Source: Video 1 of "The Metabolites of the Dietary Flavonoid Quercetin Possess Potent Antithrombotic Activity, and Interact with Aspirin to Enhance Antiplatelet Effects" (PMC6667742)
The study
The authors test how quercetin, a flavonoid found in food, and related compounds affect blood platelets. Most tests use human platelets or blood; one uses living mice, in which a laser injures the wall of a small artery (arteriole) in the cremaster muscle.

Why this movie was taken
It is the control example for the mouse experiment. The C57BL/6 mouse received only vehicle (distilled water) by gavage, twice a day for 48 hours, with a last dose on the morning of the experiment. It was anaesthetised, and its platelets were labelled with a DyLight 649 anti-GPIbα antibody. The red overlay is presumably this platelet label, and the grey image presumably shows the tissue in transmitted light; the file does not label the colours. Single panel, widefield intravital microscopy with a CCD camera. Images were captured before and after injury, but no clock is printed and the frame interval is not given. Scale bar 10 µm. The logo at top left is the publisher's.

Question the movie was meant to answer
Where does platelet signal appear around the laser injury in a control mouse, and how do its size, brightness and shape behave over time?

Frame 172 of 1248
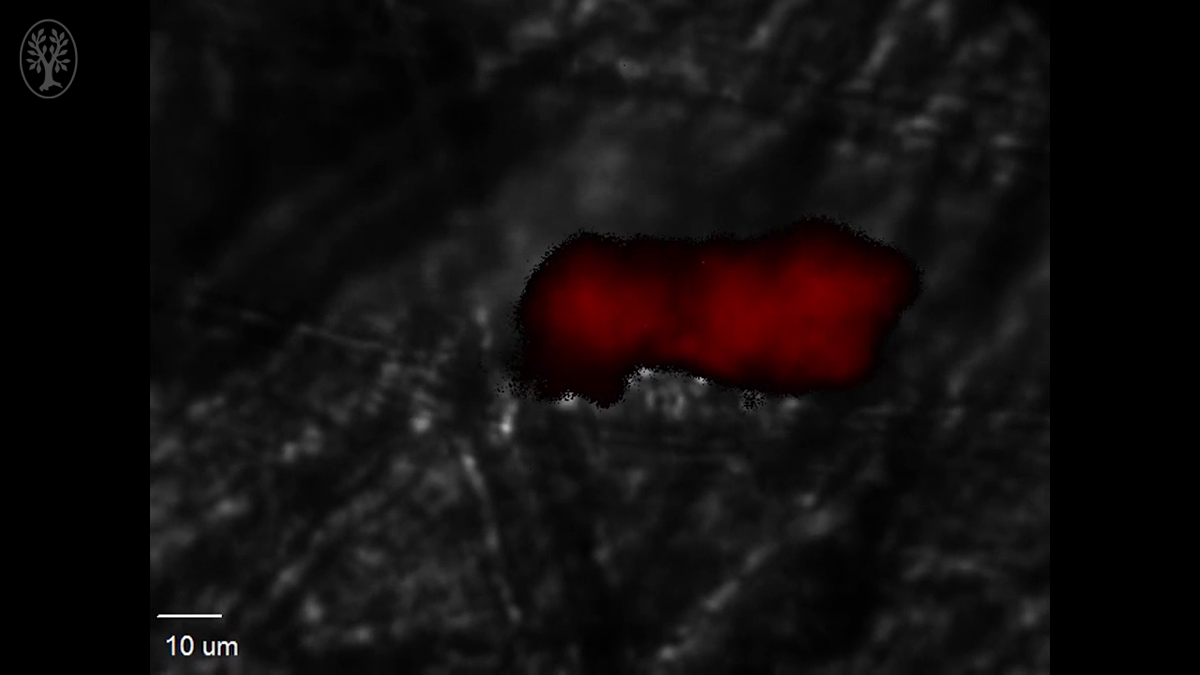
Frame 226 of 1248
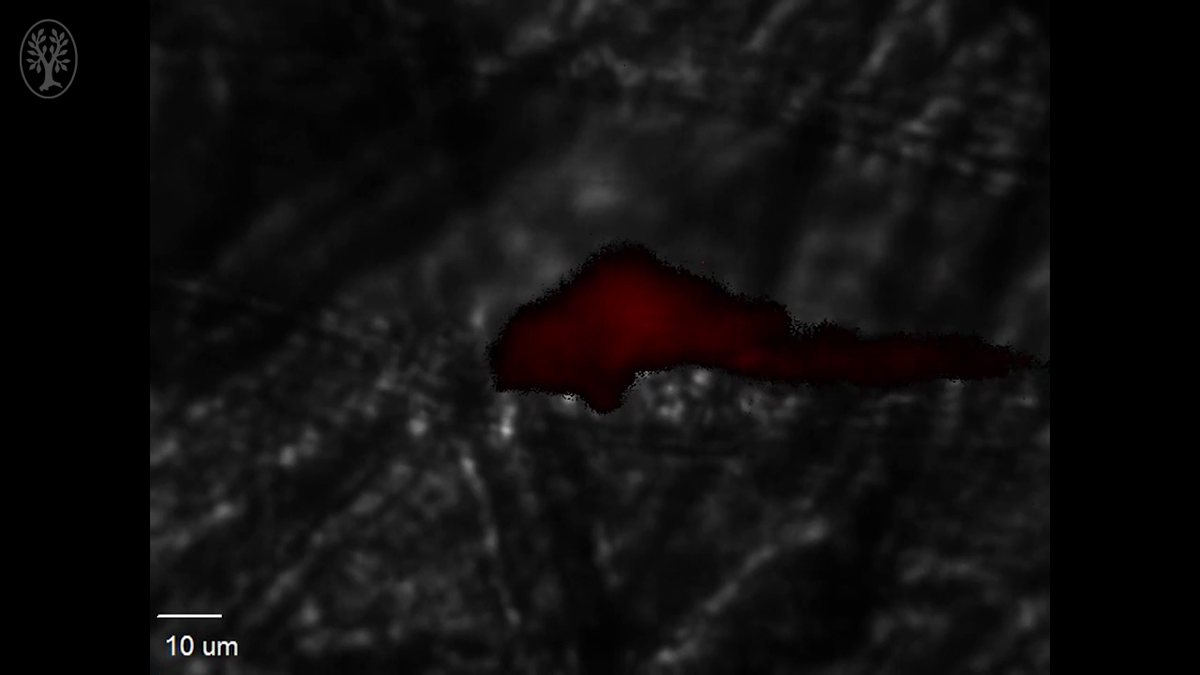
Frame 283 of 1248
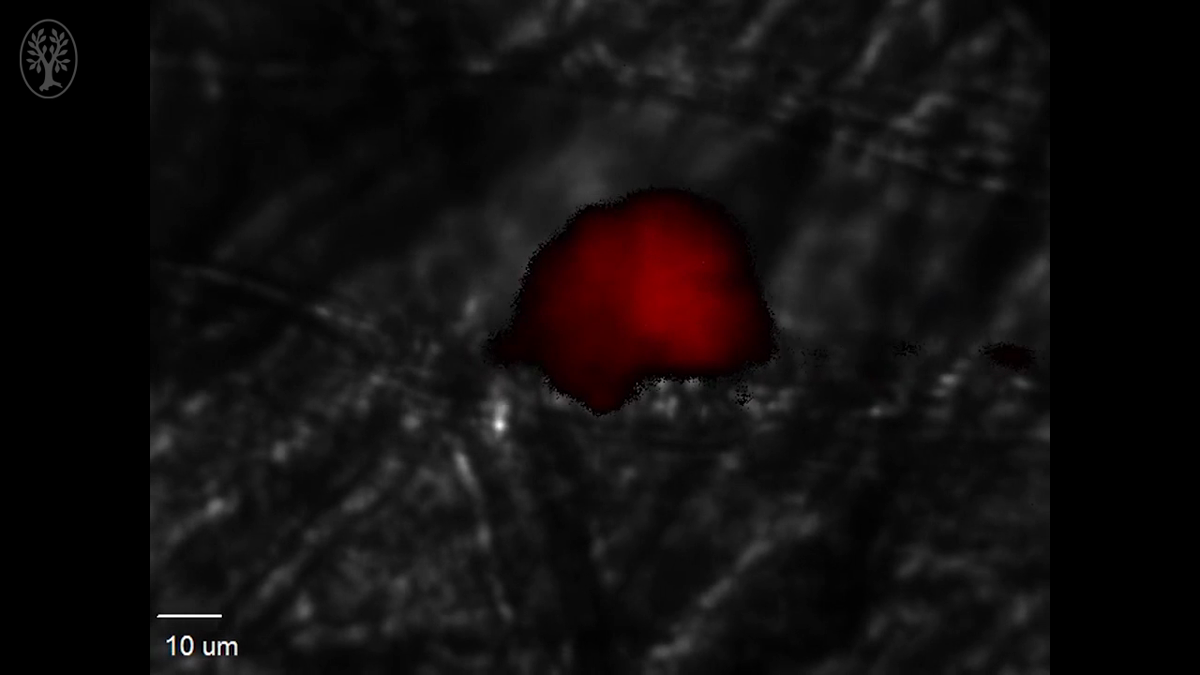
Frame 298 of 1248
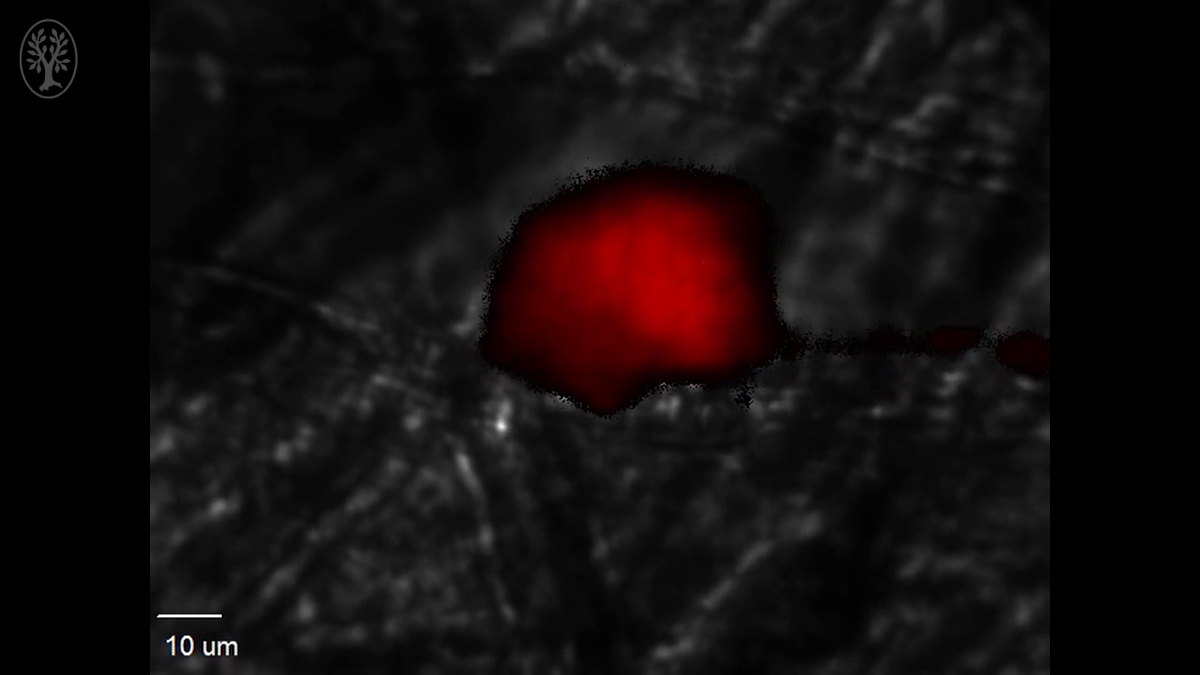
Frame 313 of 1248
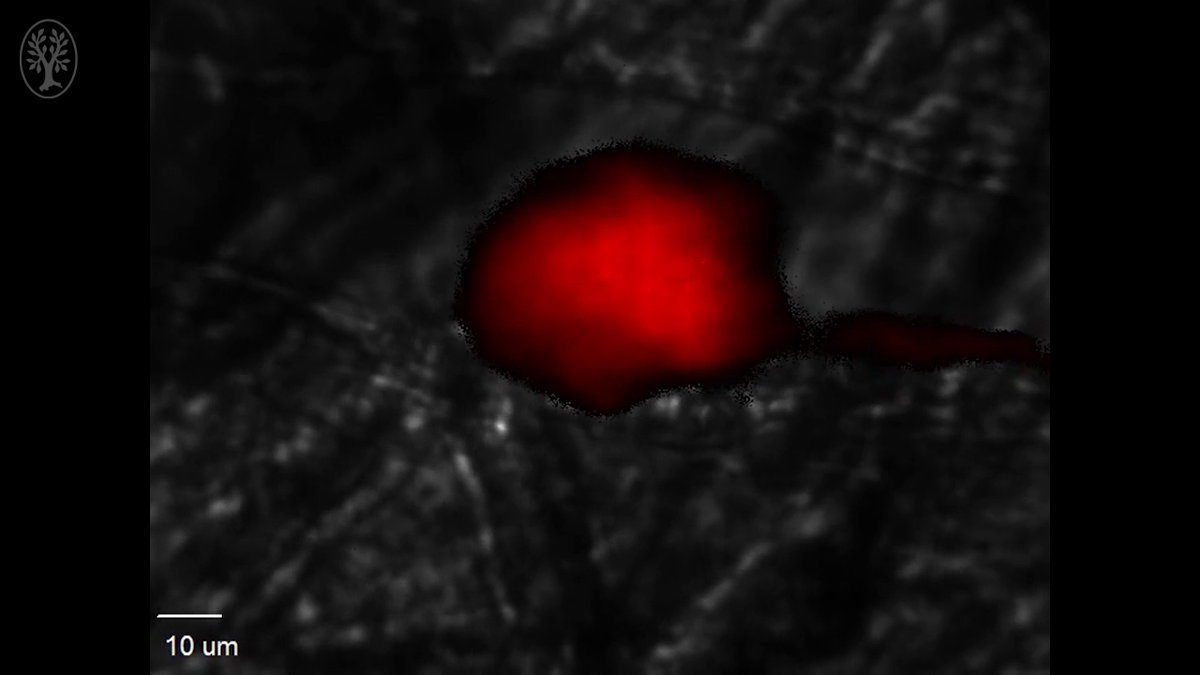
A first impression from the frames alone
The arteriole narrows on both sides of the injury while the injured segment stays wide, leaving the thrombus in a pocket. Seen: after the wall roughens (frames 124-127) the flanking walls close in from about 45 to about 30 µm apart by frame 283 and stay narrow. The injured stretch and the opposite wall there hold position, and the surrounding tissue stays almost fixed. The background describes platelets only, not a vessel response. Inference: smooth muscle beside the burn contracts (loss of endothelial nitric oxide, platelet thromboxane or serotonin, or a myogenic or laser effect), while the laser may have disabled contraction at the burn or the thrombus may prop it open. If this also occurs in treated mice, differences in tone could alter shear and confound thrombus size as a readout of platelet inhibition.

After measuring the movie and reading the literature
Injured arteriole clamps down beside the burn
In one control mouse, after a laser burned one wall of a small artery, the vessel narrowed by about 40% on both sides of the burn over one to three minutes, while the burnt stretch stayed wide with the clot inside it.

Small arteries are ringed by smooth muscle, and constriction is a classic first response to wounding. The question was whether the control movie of this thrombosis study shows it, and whether the burnt stretch is exempt. The tests that would prove contraction or its trigger (z-stack, flow, muscle reporter, platelet depletion) are not available, and there is one control vessel.

In that vessel the narrowing is clear. The arteriole is about 45 µm wide and still for 120 frames. The lower wall roughens at frame 127. By frames 139-145 both walls begin to move inward, just as platelet signal appears at frame 142. At 4 of 4 flank columns, two upstream and two downstream, width falls to 25-29 µm. Narrowing is complete near frames 500-600, later than first reported; downstream it then eases. Opposite motion of the walls, steady sharpness and tissue patches moving less than 3 µm make drift or focus poor explanations, although tissue texture does change slowly.

The burnt stretch, sampled at one column, behaves differently. The facing wall moves only 1.6 µm and the burnt wall line shifts outward, although red overlay borders it. The clot is not obviously the prop: the flanks were already narrow at frame 250, when the clot was small, and the facing wall did not follow when the clot shrank. Damaged muscle that cannot contract would explain this, but that is an inference.

The trigger is untested. Narrowing starts about 5-7 s after injury if a frame is 0.4 s, a value inferred from Fig 5G. Upstream narrowing disfavours a purely flow-borne platelet product, but not a conducted endothelial signal or local diffusion.

Evidence against a general rule comes from the isoquercetin movie. There, after correcting for field slips, the walls close by only 1-4 µm of 46, two of five columns are within error, and the upper wall near the clot also moves inward. One movie per group cannot show a drug effect. It suggests only that calibre is worth measuring.

The passages read in the source paper report platelet fluorescence; Fig 5G shows crops of these movies without comment on the wall. The nearest paper opened, a preprint available as an abstract, states that injury in vivo elicits vasoconstriction with calcium waves spreading about 205 µm both ways. Constriction after injury is therefore known. What remains is a measured example beside a laser thrombus, with the injured stretch staying wide, in one vessel. The narrowing is firm; the cause and the sparing are open.

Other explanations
For the narrowing:
1. Passive narrowing from pressure loss through a leak or the clot (about 10%). For: a leak could act on both sides. Against: obstruction alone would raise, not lower, upstream pressure; narrowing continues for 2-3 min and lasts. Untested.
2. Focus, tilt, drift, or widening in depth as the vessel narrows in plane (about 7%). For: texture correlation falls; single plane. Against: opposite motion of the two walls, tissue patches within 3 µm, sharpness unchanged, onset tied to injury.
3. Spontaneous vasomotion or field contraction (about 3%). For: Video 2 shows repeated whole-field slips. Against: Video 1 is flat for 120 frames, then moves once, at injury.
For the sparing:
4. Clot props the stretch open (about 20%). Against: the stretch was wide when the clot was tiny, and the facing wall did not follow when it shrank. For: the clot covers the lower wall there.
5. Tethering to tissue, a local dilator, or incomplete tracking under the overlay (about 35% together). For: one column only, overlay at the lower wall, no clear sparing in Video 2.

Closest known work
Nearest: PMC13738708 (opened; only abstract and significance available; preprint): 'In vivo, injury elicited vasoconstriction and bidirectional Ca2+ waves propagating 205 ± 28 µm'. Same: injury-evoked vasoconstriction in vivo, and a signal spreading both ways over distances that would cover these flanks. Differs: the abstract gives no calibre trace, no thrombus and no sparing, and does not name the in vivo vessel. What is left as new: calibre traces on both sides of a laser thrombus, with the injured stretch staying wide, in 1 vessel; the full text might contain this.
PMC11406265 (opened passages): laser capillary injury in brain; constriction of upstream vessels. Same: focal laser injury, remote constriction. Differs: days to weeks, brain, upstream only.
PMC3788741 (opened passages): laser thrombi in 40-65 µm cremaster arterioles, flow around the thrombus; no constriction in the passages returned.
PMC7664321 (opened passages): review of intravital platelet models; the passages returned did not describe calibre change after laser injury.
That wounded vessels constrict as the first step of haemostasis is textbook knowledge.

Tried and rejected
Automatic ridge following without waypoints jumped to static tissue bands and was discarded. Patch matching of the walls failed its positive control in Video 1, jumping between matches, so its Video 2 values, which ranged from none to several µm, were not used. Video 2 rests on ridge positions in tissue-stabilised averages. One script ran out of memory for Video 2 and one crashed; both were rerun. The first reader's end time (frame 283) is rejected: narrowing goes on to about frame 500-600. All ten literature searches were used; open literature only, and absence there is weak evidence.

